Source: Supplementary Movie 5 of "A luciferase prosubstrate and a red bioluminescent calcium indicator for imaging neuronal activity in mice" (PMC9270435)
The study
The authors make ETZ, a luciferase prosubstrate injected into the blood, and BRIC, a red bioluminescent calcium indicator, and test them for imaging brain activity in mice.

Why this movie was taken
It tests BRIC in a live, awake, head-fixed mouse (C57BL/6J) treated with kainic acid to induce epileptic seizures. AAV carrying BRIC under the neuronal hSyn promoter was injected into the hippocampus on each side 2-4 weeks earlier. Kainic acid was given i.p.; once tremor was evident, ETZ was injected into the tail vein and the mouse was imaged in a dark box. BRIC gives more light when calcium rises. Single panel, whole-animal view; pseudocolour shows bioluminescence intensity (bar 5000-15000, arbitrary units); the white line appears to outline the animal. Per the methods, pixels outside the signal mask are set to 0 and the slow decay of the signal is corrected. EMCCD camera, 1 s exposure; no clock or scale bar, and the frame interval is not clearly stated.

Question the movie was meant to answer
Does the bioluminescence from the hippocampus change over time in a kainic acid-treated mouse, and if so how, when and on which side?

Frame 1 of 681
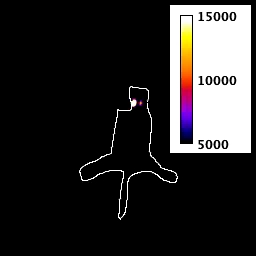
The system is the hippocampal network on both sides of an awake mouse's brain, where excitatory pyramidal cells are normally held in check by inhibitory interneurons. Kainic acid activates kainate- and AMPA-type glutamate receptors. In other work, it drives CA3, whose pyramidal cells excite one another, into synchronous firing that can spread through the hippocampus and across the midline. Each burst admits calcium through voltage-gated channels and NMDA receptors. BRIC, made only in neurons, turns that rise into brighter red light, using luciferin released from blood-borne ETZ by esterases, plus oxygen. The experiment asks whether this drug-driven activity appears as changing light, and whether the two sides change together.

Both hippocampi probably already contain working BRIC and substrate, since two separate foci glow within the head. They are very unequal: the focus near the head's edge, on the animal's left if this is a dorsal view, exceeds the top of the scale, while the other reaches only about 11,000. The left neurons may hold more calcium, but more virus, better substrate delivery or a shallower source would also explain this. One frame cannot show whether a seizure discharge is under way, and further rises in the saturated core would be hidden.

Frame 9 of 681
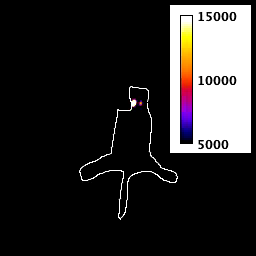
Neither hippocampus shows a clear calcium surge or collapse in this interval. The dimmer focus stays near 11,000, and the brighter one keeps its saturated core and nearly the same extent, with only small flickers at their edges. With 1 s exposures, these nine frames cover at least several seconds. Each one sums the light from many BRIC-expressing neurons, so single spikes and brief, scattered bursts would average out. Only a large shift shared by much of the labelled population should stand out, and none does on the dimmer side. On the brighter side, a change within the saturated core could be missed.

Because the inequality persists, a single passing burst on the left is a less likely cause. Lasting differences in virus expression, depth or substrate access fit better, although sustained high calcium remains possible. The steadiness does not show that luciferin supply is constant, since slow decay has been corrected. For now, this stretch probably serves as a baseline for judging later changes.

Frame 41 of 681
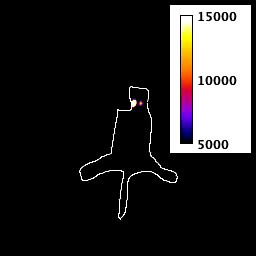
The hippocampal neurons still show no population-wide calcium surge on either side, although at 1 s exposures this interval covers at least half a minute. The dimmer focus (right, if this is a dorsal view) keeps flickering around 11,000, and only the final frame is brighter. One bright frame in so weak a source is not a discharge I would trust. The left focus stays above the scale with the same extent. Its unsaturated margin is scattered light from the same neurons, so it should follow the hidden core, and its steadiness makes a large left-sided rise or fall unlikely.

Tremor was evident before ETZ was given, so the drug had already affected the animal, yet the labelled neurons are not visibly swinging together. In other work, kainate seizures come in episodes, and between them GABA-releasing interneurons can still limit how far CA3 bursts spread. This quiet stretch is probably such an interval, though a steadily elevated calcium level would look equally flat.

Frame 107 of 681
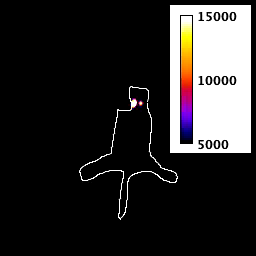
The labelled neurons on both sides probably enter a calcium rise together, the first swing far beyond the earlier flicker. The right hippocampus holds near 11,000 until about frame 89, brightens briefly by frame 93, then drops below its starting level at frames 95-99. From about frame 101 it climbs in order, and by frame 107 its light above the display floor is about twice the starting amount. The left focus shows no comparable dip, but from frame 105 its margin brightens and its saturated area grows. That growth probably means more scattered light from the same neurons, not activity invading new tissue.

A joint rise fits synchronous bursting that has escaped inhibition. The brief peak and trough beforehand could be a single burst followed by inhibition. In CA1 of kainate-treated mice, flashes and a calcium build-up precede a slower calcium wave (PMC4770289). The hippocampal commissure helps synchronize seizure activity on the two sides (PMC7854570), though kainate reaching both could also drive them together. Both are clearly raised by frame 105, so neither visibly leads.

A surge in blood flow, carrying more luciferin and oxygen, could brighten both sides too. The next frames must show whether the rise lasts.

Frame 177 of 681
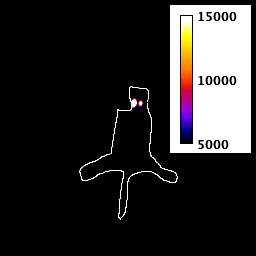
The labelled neurons of both hippocampi probably stay in a raised calcium state, so the rise was no brief burst. The right focus remains near or above the top of the scale almost throughout these 70 frames (at least about 70 s). It sags modestly around frames 150-161, then climbs to a wider saturated core, giving over three times its starting light by frame 177. A single burst's calcium would be pumped out within seconds, so repeated discharges probably keep refilling the cells. In other work, silencing CA3 output prevents kainate-driven seizures and hippocampal synchrony (PMC4797997), so recurrent CA3 excitation is a likely driver.

The left hippocampus brightens too. Its core is hidden by saturation, but its forward, midline and rear margins all stay brighter than at the start, and its saturated area is about a quarter larger. The margin farthest from the right focus brightens as well, so light scattered from the right does not explain this.

The shared course fits seizure activity engaging both sides, but extra luciferin, oxygen or blood flow reaching the whole brain would also be shared. The right's larger late climb hints at a local contribution.

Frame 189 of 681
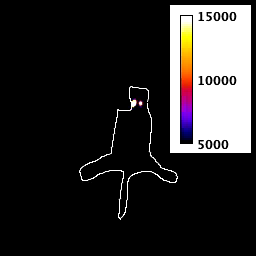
The right hippocampal neurons probably hold their raised calcium, since that focus stays saturated throughout these 12 frames (at least about 12 s) and reaches its brightest so far around frames 183-187. It is narrower at frame 189, but its core has not returned toward the starting level near 11,000, so the high state has not ended.

The left hippocampus is starting to dim. Its margin fades gradually from frame 177 to 187, then drops at frame 189 to its starting brightness, with the forward and midline edges of its saturated area falling below the top of the scale. Fewer neurons bursting together could do this within seconds as pumps and exchangers clear calcium. Gradual substrate loss is too slow to explain the final step, but a brief fall in blood flow or a slight head shift could, particularly because the right dims a little in the same frame. If the left stays low while the right stays high, the two sides are no longer changing together.

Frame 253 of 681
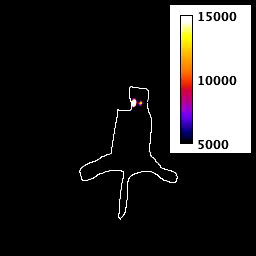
The two hippocampi probably leave the raised calcium state at different times. The left stays dimmer after its drop at frame 189: its margin recovers only about a quarter of its earlier gain and its saturated area is smaller through frame 253. The right declines slowly but keeps returning to the top of the scale until about frame 231. It then falls within a few frames and settles near 11,000-12,600 for most of frames 245-253, still brighter overall than at the start. The right high state therefore lasted about 125 frames (at least about 125 s), some 40 frames longer than the left's.

Fewer cells bursting together would let pumps and exchangers clear calcium. In other work, adenosine release, calcium-activated potassium currents and recovering inhibition help stop seizures. These brakes may act sooner on the left, or recurrent excitation may keep re-igniting the right for longer.

A brain-wide loss of luciferin should dim both sides together, so the staggered endings favour local causes. Local loss of blood flow or oxygen is one of them: severe hypoxia from reduced perfusion follows seizures in rodents (PMC5154758), and BRIC needs oxygen.

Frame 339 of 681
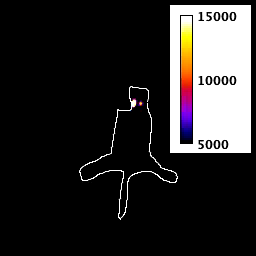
The right hippocampal neurons probably wind down unevenly rather than stopping at once. The focus stays low until about frame 259, recovers to roughly 14,000 for about 45 frames (at least about 45 s), then sinks again from about frame 305 and by frames 329-339 often falls near 11,000. Its total light remains about a third to a half above the starting amount. If calcium drives this, recurrent excitation re-recruited some cells before the number bursting together fell again. In other work, kainate seizures often wax and wane this way while the drug persists.

The left focus follows a similar late course: its margin stays slightly raised until about frame 310, then returns to its starting brightness. Because both sides dim together this time, coupled quieting is possible, but falling luciferin supply or imperfect decay correction becomes a stronger alternative than it was for the staggered fall near frames 189 and 233.

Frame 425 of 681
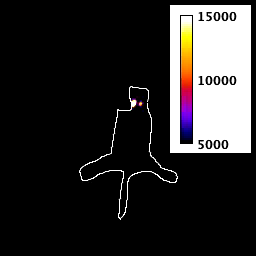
The right hippocampal neurons probably settle at an intermediate calcium level, with a slow, shallow swing instead of distinct bursts. Averaged over many frames, that focus sags to its lowest around frames 380-390, then brightens by about a third up to frame 425. The faster jumps, between about 10,500 and 14,500 from one frame to the next, keep no order, so they are probably photon noise and not bursts starting and stopping.

The left focus stays saturated, but its margin makes the same slow swing, dimmest around frames 375-410 and slightly brighter by frame 425. Network activity waning and returning on both sides could do this: in other work, hippocampus exposed to kainate fires population bursts between larger seizures, and more or fewer of them would shift the average. A slow change in blood flow, luciferin supply or decay correction would also be shared, and at this size it explains the swing just as well.

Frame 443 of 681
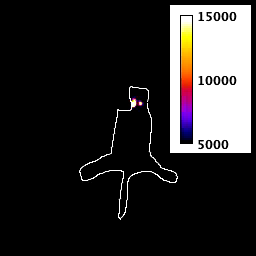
Both hippocampi are probably at a small crest of calcium, higher than around frames 380-390 but well short of the long bright phase. The right focus averages about twice its starting light over these 18 frames (at least about 18 s), touching the top of the scale at frames 427 and 443. The left focus remains saturated and its margin is also slightly brighter. At frame 443 its forward part dips just below the top of the scale while its outer margin is bright, so its total light does not fall.

A modest return of population bursting on both sides would fit. Single-frame highs and lows on the right alternate without building up, so I would not read them as cells being progressively re-recruited; photon noise from a weak source does this. Because both sides share the crest, a passing gain in blood flow or luciferin remains an equal alternative.

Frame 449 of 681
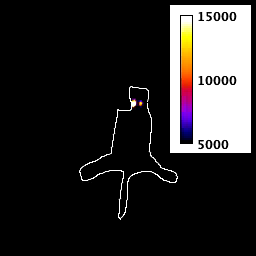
The right hippocampal neurons show no sustained return to the raised calcium state: after the peak at frame 443 the focus dims by frame 447 to about 11,500, then regains nearly 14,000 by frame 449. A brief synchronous burst could end this fast, because once firing stops, pumps and exchangers can clear much of the calcium from neuronal cell bodies within about a second. Recurrent CA3 excitation that kept re-igniting the cells, as I proposed for the long bright phase after frame 107, should instead have held the light up. A jump and fall within a few exposures is also what photon noise from a weak source looks like, so this peak is weak evidence of a burst.

The left hippocampus is saturated again in its forward part by frame 445, while its outer margin dims slightly through frame 449. With both sides a little lower than at frame 443, the small crest may be passing, but six frames are too few to separate that from flicker.

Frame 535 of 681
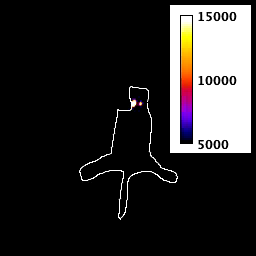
Both hippocampi probably sit in a quieter calcium state, with no second episode yet. The right focus sags to a shallow low around frames 473-497, then recovers slightly, and through frame 535 it still jumps between about 10,500 and 14,500 without holding a saturated core. The bright samples near its end are separated by dim ones, so they are probably noise or isolated small bursts. Even at this low, the right gives more light than in the first frames.

The left focus dims over the same stretch: its rear margin weakens and its saturated area shrinks below the size it had at the start. Less frequent bursting on both sides would fit, as inhibition and potassium currents restrain CA3. A shared fall in luciferin or oxygen fits too; in other work, hippocampal oxygen drops severely after seizures (PMC5154758). Supply alone does not easily explain why the left is now below its starting level while the right is above its own. The faint glow between the foci is probably scattered light, not evidence of activity crossing the midline.

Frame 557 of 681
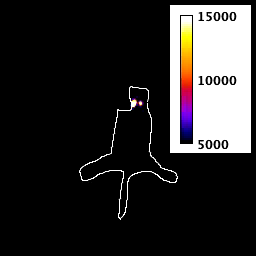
The hippocampal neurons are probably just beginning to leave their quiet level. Through about frame 547 the right focus alternates between roughly 11,000 and 14,000, the same flicker as before. From frame 549 it is bright in most samples, and by frame 557 its light is about three-quarters above that quiet average. A climb over about 10 frames (at least about 10 s) is too slow for one burst's calcium: in the authors' footshock movie, BRIC light rises and falls back within a few frames. More cells joining repeated bursts, as inhibition and potassium currents wane, would fit better.

The left focus stays saturated, and its margin also turns up, dimmest at frame 541 and above its starting brightness by frame 557. Both sides therefore brighten together, but the rise is still small. A slow gain in local or brain-wide blood flow fits as well, and a few bright frames cannot yet establish a second episode.

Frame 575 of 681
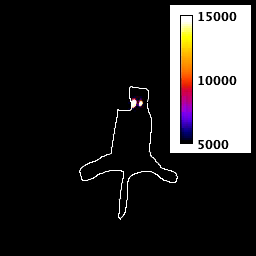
The neurons of both hippocampi probably enter a second raised calcium state, with more labelled cells bursting together. After a brief low at frame 559, the right focus climbs through these 18 frames, reaching the top of the scale by frame 565 and, at frame 575, giving more than twice its quiet light from its widest saturated core of this climb. Several bright samples over at least about 10 s outlast a single burst's calcium, so repeated bursts, re-ignited by recurrent CA3 excitation, fit better.

The left hippocampus rises with it. Its margin brightens steadily and its saturated area grows, so by frame 575 it is well above both its quiet level and its starting level. Faint glow around both foci increases as more light scatters. As with the rise near frame 107, the commissure could couple the two sides, or kainate could excite both. A shared surge in blood flow, oxygen or luciferin remains possible, since it too would brighten both.

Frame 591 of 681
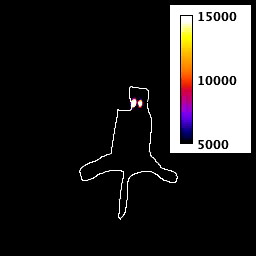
Both hippocampi probably remain in the second raised calcium state, but they do not peak together. The left brightens most around frames 579-585: its margin and saturated area spread on all sides to their greatest extent so far, while the right sags slightly. The right then climbs again from frame 585 and by frame 591 has a saturated core broader than at frame 575, with about five times its starting light, as the left begins to ease. The right has now stayed at the top of the scale for about 25 frames (at least about 25 s), so recurrent CA3 excitation is probably re-igniting bursts on both sides.

A peak on one side several seconds before the other is hard to get from a single brain-wide surge in luciferin or oxygen, so it favours partly separate local activity. One possibility is that discharges intensify first on the left and then recruit more cells on the right through the commissure. Saturation hides the left core, however, and local blood flow could also differ between sides.

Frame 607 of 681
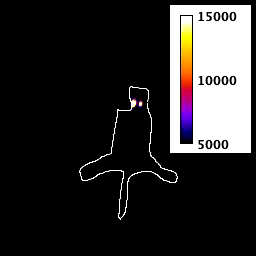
The neurons of both hippocampi probably keep bursting together through about frame 603, which strengthens the case for a second sustained episode. The right focus is at its brightest of the movie so far, with a broad saturated core, and it has stayed at the top of the scale for roughly 40 frames (at least about 40 s). The left margin brightens again as well, so both sides are high together around frames 597-603. Calcium pumps would clear a single burst long before then, so repeated CA3-driven discharges remain the likelier source.

Both sides then fall sharply. Between frames 603 and 607 the right loses about two-fifths of its light, though its center is still at the top of the scale. The left margin drops almost to its starting brightness, and the glow between the foci fades. Fewer cells joining each burst on both sides could do this within seconds, as inhibition and potassium currents gain ground. A sudden fall in blood flow, or a head movement, would dim both too, and its persistence cannot yet be judged.

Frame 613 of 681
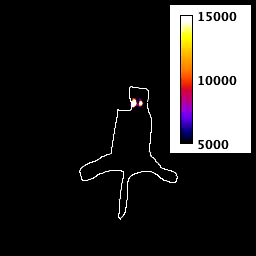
Both hippocampi probably pause briefly and then resume bursting within the second episode. The fall that began after frame 603 bottoms on both sides near frame 609, with the left below its starting brightness and the right at about half its recent light. Both then recover together, and by frame 613 the right has a saturated core again and the left margin is most of the way back. The whole dip lasts about 10 frames (at least about 10 s) and is far larger than flicker.

A shared pause followed by re-recruitment fits two sides linked through the commissure: when synchronous bursts fail, pumps clear calcium within seconds, and recurrent CA3 excitation can then restart them. Neither side visibly leads.

A short fall in blood flow or oxygen would also be shared. Both foci move very slightly toward the rear during the dip, so the head may have shifted, but front and rear margins dim together, which a shift alone would not produce.

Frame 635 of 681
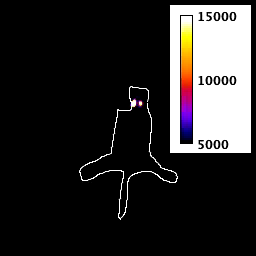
The two hippocampi probably begin to leave the second raised state at different rates. After frame 613 the right recovers to a broad saturated core by frame 617, nearly as bright as before the pause, then declines slowly. By frame 635 it still touches the top of the scale and gives almost three times its starting light. The episode there is close to 70 frames long (at least about 70 s, counting from frame 566). Such persistence fits recurrent CA3 excitation re-igniting bursts while the drug remains, with gradually fewer cells joining.

The left also recovers by frame 617, then fades, and by frame 635 its margin is back at its starting brightness, with a smaller saturated area than at the start. The left therefore winds down first, as it did near frame 189, which suggests that inhibition and potassium currents gain the upper hand there sooner. A lasting rise in blood flow on the right, or decay correction that suits one side better than the other, could also separate them.

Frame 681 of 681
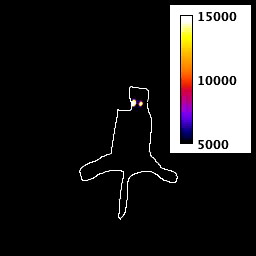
The right hippocampal neurons probably drift slowly down from their high-calcium state without leaving it, as fewer labelled cells join each burst. That focus loses its broad core but stays near the top of the scale with frame-to-frame flicker, ending near 14,000-14,500 with more than twice its starting light. The decline is gradual, so the single dim and bright frames are probably noise on top of it, not separate pauses. Recovering inhibition and potassium currents could be restraining CA3 while kainate keeps re-igniting it.

The left hippocampus ends lower than it began: its margin is dimmer and its saturated area smaller than in the first frames. A decay correction that was wrong by the same factor on both sides could not leave one above its start and the other below, so the right probably keeps some locally raised calcium. Unequal oxygen, blood flow or correction remains possible.

Overall, both sides show two long bright phases that suggest seizure-like activity, and in each the left fades before the right. Without simultaneous electrical recording here they do not prove it, and saturation still hides how large the left-sided changes are.

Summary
Kainic acid excites hippocampal pyramidal cells through glutamate receptors. In other work, recurrent CA3 connections then drive synchronous bursts that let calcium into many neurons. BRIC in those neurons should convert the calcium rise into light, using luciferin from ETZ and oxygen. Times are minimums, assuming at least 1 s per frame.

Both hippocampi brighten in two long phases. The right (if this is a dorsal view) holds near 11,000 until about frame 89, flickers up and down, then climbs from frame 101 to the top of the scale and stays high until about frame 231 (about 125 s). It falls to an intermediate level with slow, shallow swings, climbs again from about frame 550, peaks near frames 591-603 at roughly five times its starting light, and ends more than twice as bright as it began.

The left core is saturated, but its unsaturated margin and the area at the top of the scale report its course. They rise from frame 105, fall back largely near frame 189, rise again from about frame 550, peak near frames 579-585, and return to the starting level by about frame 635. Both sides share a sharp dip at frames 605-613. Repeated bursting held in check by inhibition and potassium currents probably explains this, although blood flow, oxygen or substrate supply could contribute.

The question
Yes: hippocampal bioluminescence changes on both sides, in two phases that begin about 450 frames apart. On the right the focus is low in frame 1, high in frame 187, intermediate through most of frames 320-545, highest near frame 600 and lower in frame 681. The left rises with it each time. Neither side visibly leads the first rise; in the second the left peaks 10 or more frames earlier, and in both phases the left fades first. Both phases far outlast a brief evoked response, which in the authors' footshock movie lasts only a few frames. They are also longer than most kainate-induced CA1 calcium waves measured by fluorescence, which averaged 31 s at half height (range 16-69 s) and usually recurred (PMC4770289).

The true size of the left changes is hidden by saturation. Without electrical recording, an untreated control or a calcium-insensitive reporter in this movie, seizure activity remains an inference.

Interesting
First, the left hippocampus fades before the right in both phases, by about 40 frames in the first. The two sides may start together through the commissure or the shared drug, yet stop through local inhibition, potassium currents or energy supply. Confidence is moderate for the timing and low for the cause. Rescaled raw data, bilateral electrical recording and silencing of the commissure would test it.

Second, the right hippocampus never returns to its early low and ends brighter than it began, while the left ends dimmer. One shared error in decay correction cannot do both. Kainate may leave right-sided neurons with raised calcium or weaker inhibition, or oxygen may fall more on the left, since severe local hypoxia follows seizures in rodents (PMC5154758). Confidence is low to moderate. Raw traces, local oxygen probes and a calcium-insensitive luciferase would separate these.

Third, both sides dip and recover together within about 10 frames near frame 609, in the middle of the second phase. This may be a shared pause in bursting, or a brief fall in blood flow or a head movement. Confidence is low. Electrical recording with head tracking would tell.

